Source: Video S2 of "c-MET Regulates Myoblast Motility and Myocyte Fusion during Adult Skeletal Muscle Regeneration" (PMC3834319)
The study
The authors inactivate the receptor tyrosine kinase c-MET, whose ligand is HGF, in adult mouse muscle stem cells (satellite cells) using a tamoxifen-inducible Cre, and test what the receptor does in these cells and in muscle repair after injury.

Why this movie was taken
It belongs to a live-imaging assay of single myoblasts in culture; Video S1 is the matching control. These are primary hind-limb myoblasts from mutant mice (Pax7-CreERT2/+; c-Met F/F; Rosa26-LacZ), plated sparsely on laminin in migration medium (10% FBS in DMEM). Cultures were about 90% lineage-marked myogenic cells, so some cells may be non-myogenic. One panel, greyscale Hoffman modulation contrast (transmitted light, relief-like shading), 10x objective; no fluorescent marker is shown. The caption says one frame every 4 min for 6 h, but the file has 72 frames (about 4.7 h at that interval), so the exact span is unsure. No clock or scale bar is visible in the first and last frames. Whether HGF was added here is not stated.

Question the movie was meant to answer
How do myoblasts without working c-MET behave over several hours, in shape, distance travelled and speed?

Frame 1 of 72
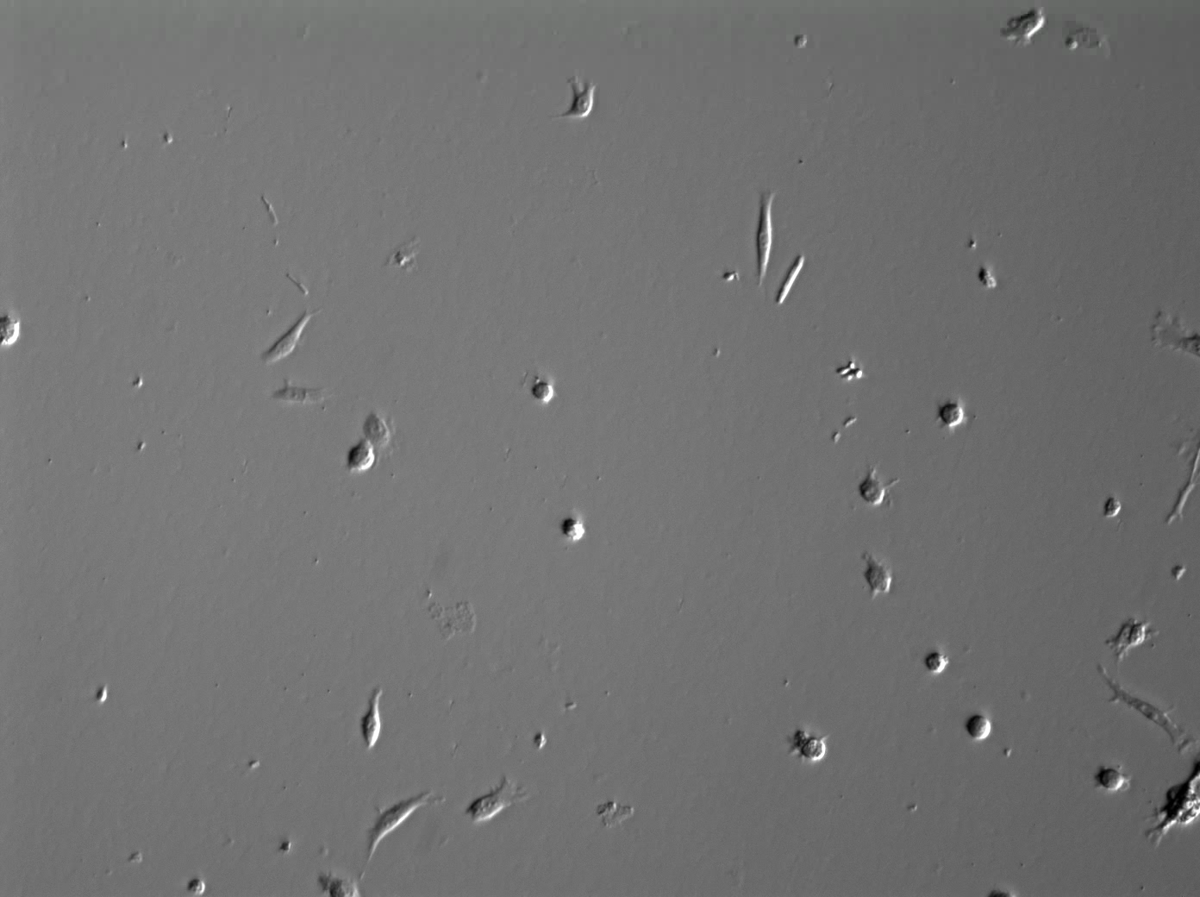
These are activated satellite-cell progeny, primary myoblasts, sitting alone on laminin so that each must move by its own machinery. A migrating myoblast normally pushes out an actin-driven protrusion, anchors it to laminin through integrins, pulls its body forward with actomyosin and releases its rear. In other work, HGF binding to c-MET feeds this cycle through PI3K, Rac and ERK signalling, and in muscle it helps wake satellite cells and draw them toward damage. Here the receptor gene has been targeted for deletion, so the experiment asks how well cells polarise, travel and keep up speed without it; serum still supplies other growth factors.

At the start the population is mixed. A minority are polarised spindles with tapered ends, showing that c-MET loss does not abolish elongation or adhesion. Many others are compact and rounded, their steep relief indicating thick, poorly spread bodies; several bear short spikes pointing in many directions, as if protrusion occurs without one dominant front. A few smooth spheres could be loosely attached, preparing to divide or dying, and the granular patches and fragments are probably cell remains. Some cells may be non-myogenic or may have escaped recombination. One frame cannot show motility, and roundness alone cannot be blamed on the mutation without the control.

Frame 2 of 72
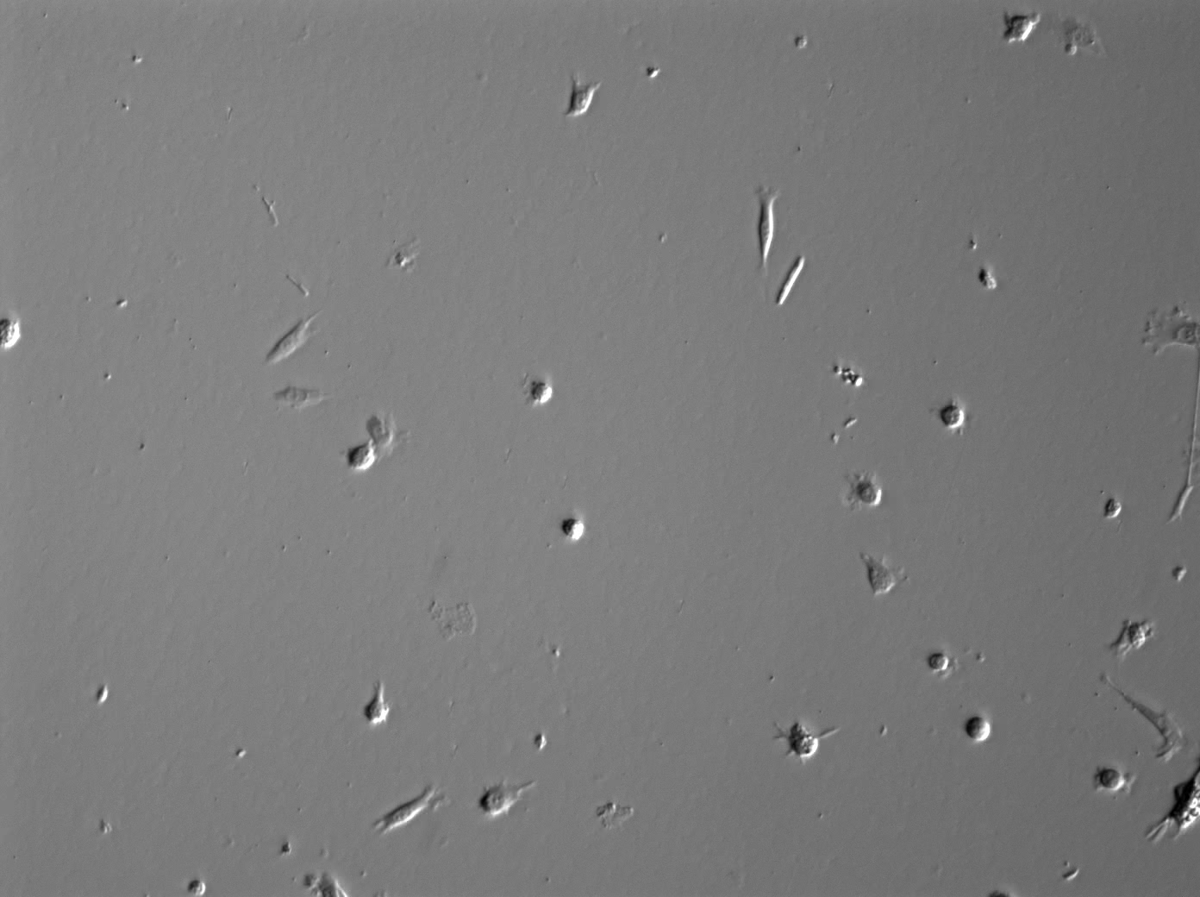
The myoblasts are remodelling their edges quickly while most cell bodies barely move, so protrusion and retraction are active in this mutant culture within one interval, nominally 4 min. The elongated cell near the dark clump shows the clearest polarity: one end widens into a ragged fan while the opposite process stays thin, probably Rac-driven actin branching at a new front. The upright spindle also broadens one tip as its opposite tail shortens, and a lower spindle pulls in its long tail, consistent with adhesion release and actomyosin contraction.

Compact cells are active too, but less coordinated. One flattens into a triangle, another swaps a long spike for a fringe on its other side, and a third extends spikes to opposite sides, which may pull against each other. Serum factors and integrin–laminin signalling could sustain this without c-MET, though individual cells' deletion status is unseen. The smooth sphere and straight rod stay inert; the rod may be debris rather than a spindle myoblast.

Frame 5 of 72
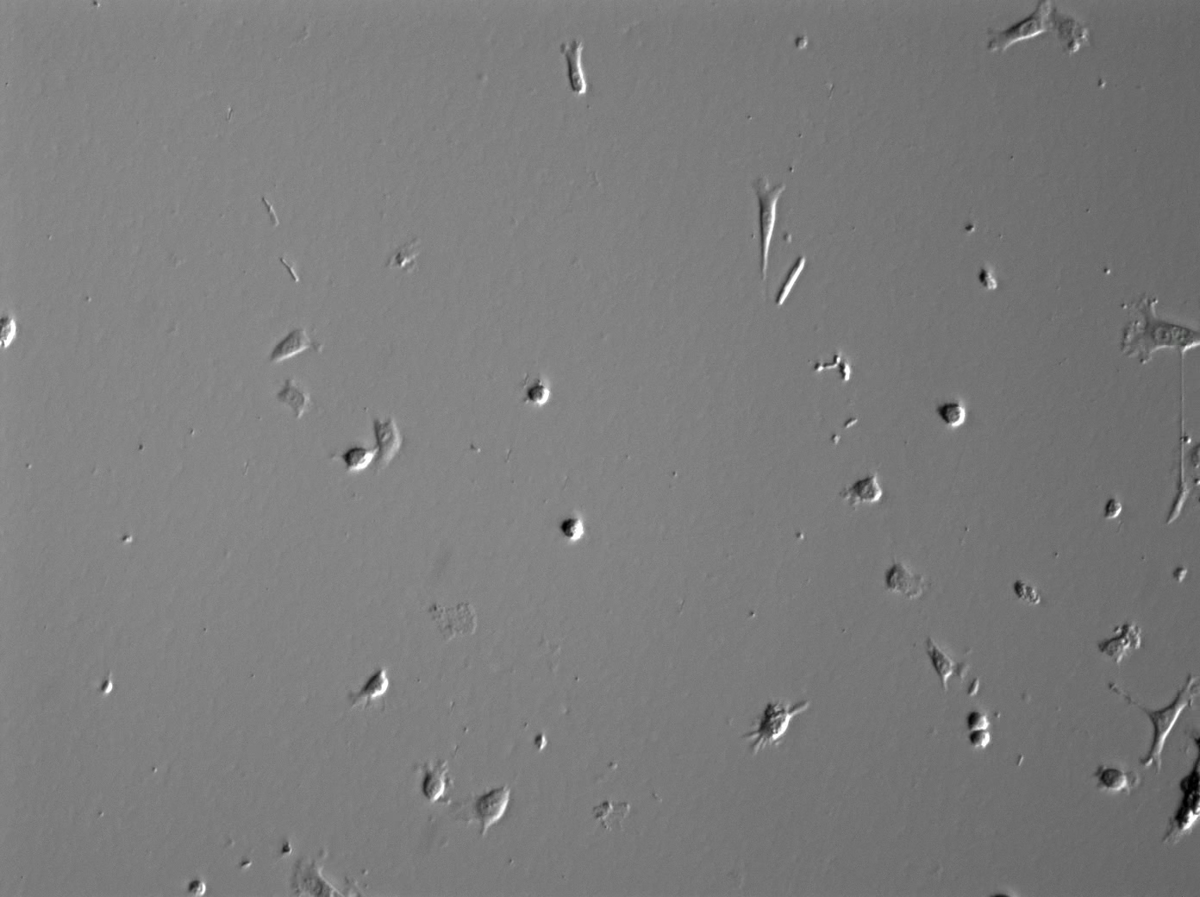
A myoblast has completed cleavage: the smooth sphere I called inert was a rounded mitotic cell. It stays single until frame 3, and by frame 4 two equal, still-rounded daughters sit side by side. Anaphase and furrowing therefore fell within about one interval, presumably through a RhoA-driven actomyosin ring. Cell division thus continues in this culture, probably supported by serum mitogens, though this cell's recombination status is unknown.

Shape is also reversible. The round cell just above the daughters spreads stepwise into a tapered, spiky form, while the lower spindle collapses into a compact, spiked body within one interval, so rounded and polarised shapes are interchangeable states here. The cell near the dark clump turns its fan into two diverging arms while its old tail stays anchored, suggesting competing fronts pulling on one body. The myoblast near the top edge instead forms one ragged front and advances roughly half a body length, so directed movement remains possible, but many round cells still hold position.

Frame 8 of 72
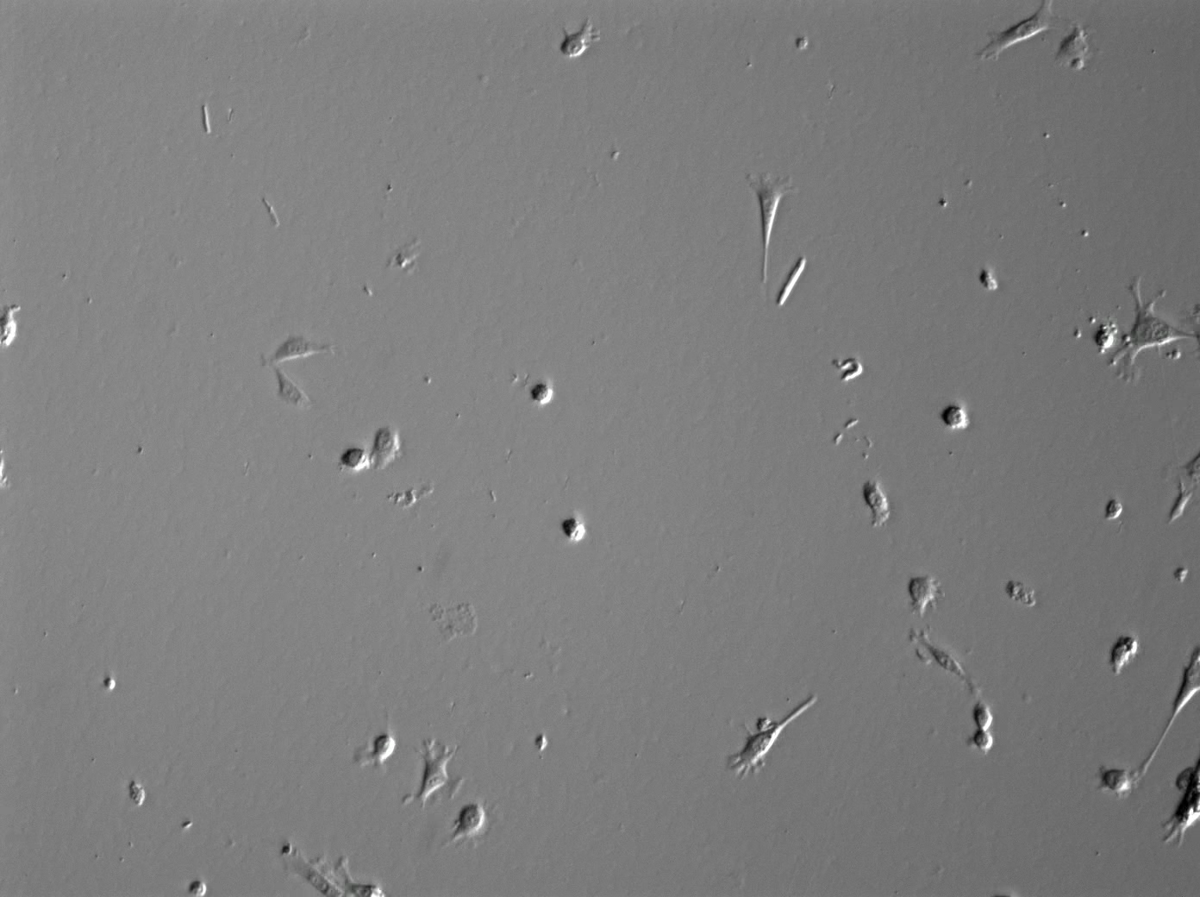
The myoblast near the dark clump settles its competition between three ends by giving up the oldest: its original tail is gone by frame 6, and its two new arms line up as one axis. The upper arm becomes the front and the body moves off along it, while the lower arm stays stuck, reaches the round neighbour and is drawn into a long thin tail. A recent protrusion has thus become the rear, and traction outpaces adhesion release. At the right margin, the taut thread between the large cell and the spindle below it gives way between frames 6 and 7.

Polarity does not predict travel here. The upright spindle widens its fan with its tail tip planted, whereas a compact cell in the lower left covers more than a body length without elongating. The top-edge myoblast retracts its rear, rounds up, then fans in a new direction, suggesting weak persistence, which only the control can link to c-MET.

The spiky lower cell gathers its protrusions into one thick process opposite a fringed end, and one mitotic daughter begins elongating. The beaded cluster beside the large cell is probably drifting remains, not a migrating cell.

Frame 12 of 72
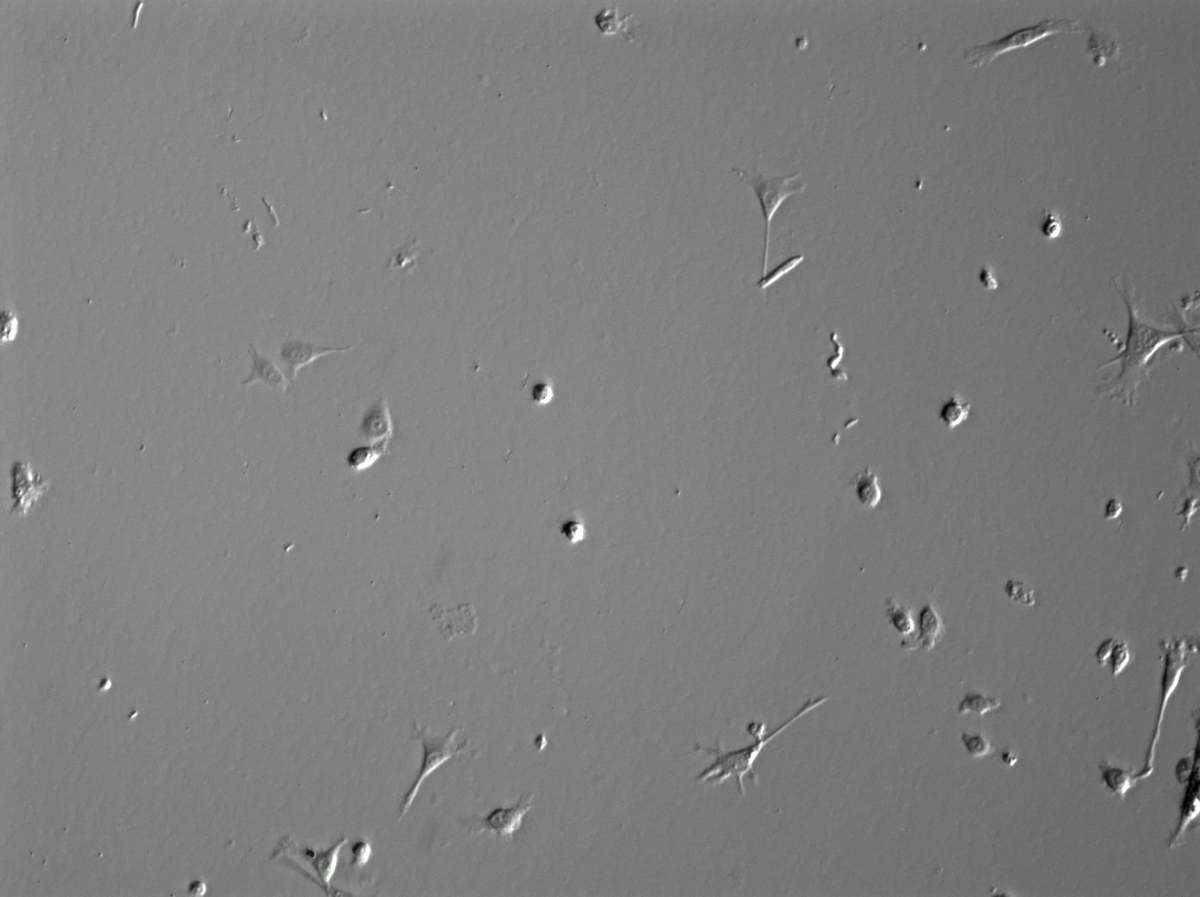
The spindle myoblast wedged between a compact cell and two paired round cells releases its rear abruptly. It stays stretched against the pair through frame 10, then by frame 11 it has let go, recoiled and rounded up beside the compact cell, probably because stored actomyosin tension collapsed once adhesion failed. The paired cells separate and flatten in the same step, so all three may have been mechanically coupled, though ordinary post-mitotic spreading could also explain their change.

Other cells are building polarity. The lower-left spiky cell resolves into a fan with one long tail, and the upright spindle shifts its body into its fan while its tail tip stays planted. Near them, a compact cell travels several diameters in a roughly constant direction, so persistence is not uniformly weak in this mutant culture. The cell beside the dark clump still drags its tethered tail.

The rods drift or swivel freely, which supports reading them as debris.

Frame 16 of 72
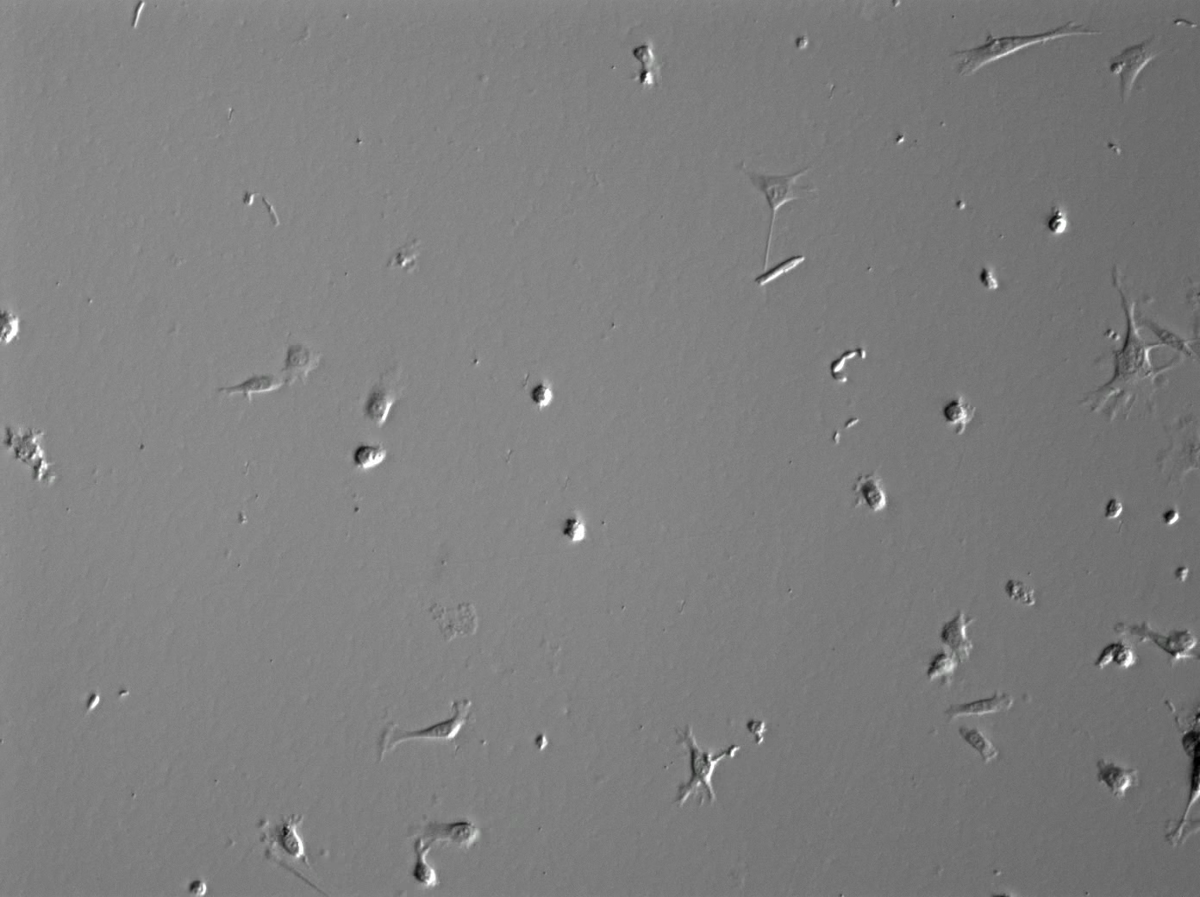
Rear release is now freeing several myoblasts, and the outcome differs from cell to cell. The tail tethered beside the round neighbour, near the dark clump, lets go between frames 12 and 13, then collapses into the front by frame 15. A second cell enters there, so I can't say which one owns the new sideways process. The lower central spindle holds its long process through frame 15, then loses it within one interval and becomes a many-armed star. Release there probably drops tension and leaves no dominant front rather than driving the cell forward.

The lower-left fan cell instead pulls in its tail and turns into a spindle on a new axis. The two formerly paired cells lengthen gradually side by side, favouring ordinary spreading over recoil as the explanation for their earlier flattening.

Near the bottom edge, the round cell and the persistent traveller move toward each other and touch through a thin process; nothing shows fusion. The top-edge myoblast has become two-lobed, which could mean division or merely contraction.

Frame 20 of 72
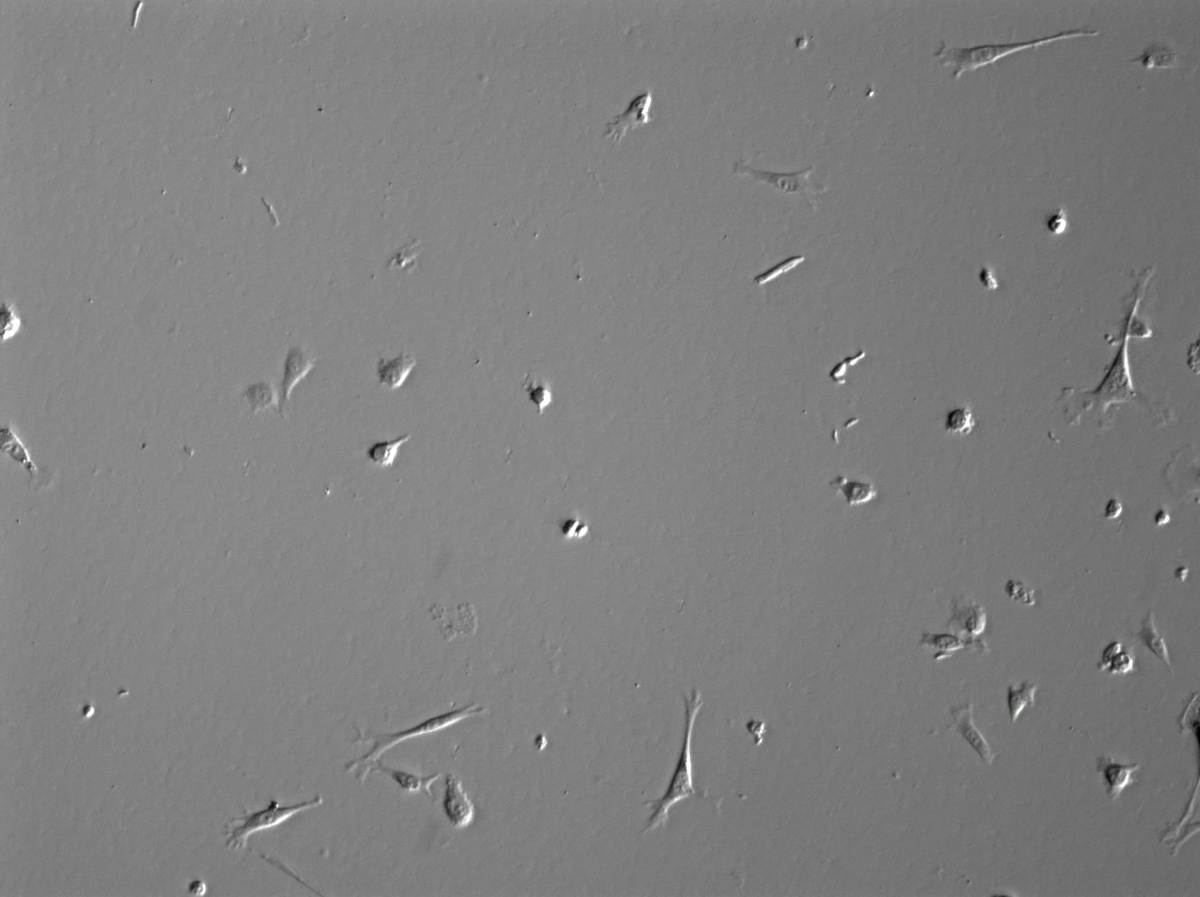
Rear release and repolarisation can follow each other quickly in this mutant culture. The star-shaped lower central myoblast resolves its competing arms into one axis by frame 17, then lengthens into a long spindle with a broad lower end. Its loss of a dominant axis was therefore brief, so Rac-driven protrusion and rear contraction can probably re-segregate without strong c-MET input, if this cell is truly recombined.

The upright spindle finally frees its long-planted tail between frames 17 and 18, but its body hardly advances; it re-forms as a crosswise spindle instead. One of the two side-by-side cells likewise collapses into a spiky form and shifts away, while its neighbour stays elongated.

The two-lobed top-edge myoblast becomes a single cell that fans and moves inward, favouring contraction over division. The touching pair near the bottom edge separates by frame 17, so that contact was transient, not fusion.

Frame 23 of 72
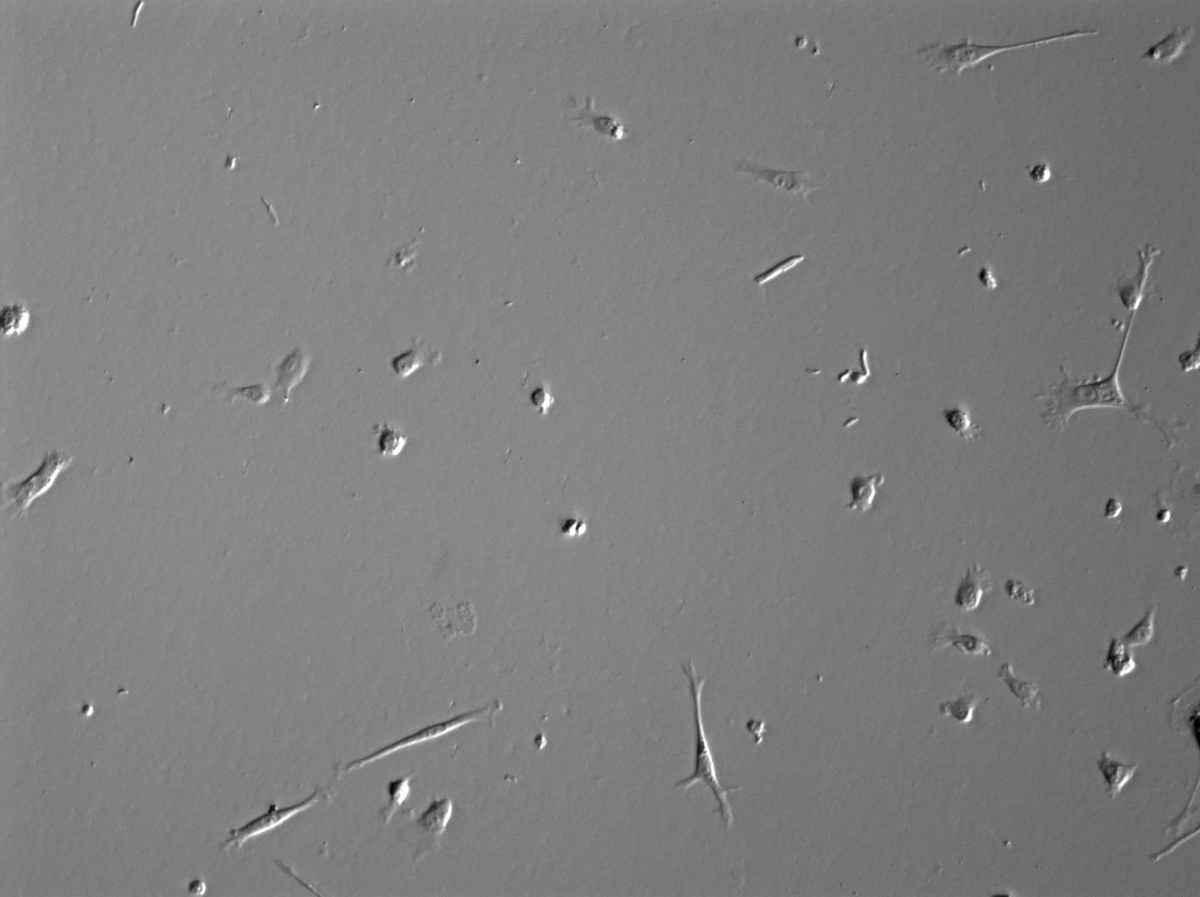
Contact and separation are reshaping these myoblasts without stopping movement. The long lower-left spindle gives up its branched front: a small neighbour pressed beneath it rounds up, extends spikes and backs away by frame 23, while the spindle narrows that end to a thin process almost meeting the tip of the next spindle. This could reflect contact-driven retraction, though coincidence is possible; end-to-end alignment alone does not show fusion or differentiation.

The left-margin myoblast turns faster: it contracts by frame 21, fans by frame 22, then forms a spindle roughly perpendicular to its old axis, so rounding can serve as a reset step. The large right-hand cell shifts sideways behind a ragged fan and draws its upper process into a thin tether, and the top-right cell likewise advances while its tail tip stays planted. Slow rear release thus still limits some cells. The lower central spindle stretches further, but its lower end splits into diverging arms, so its single front was short-lived.

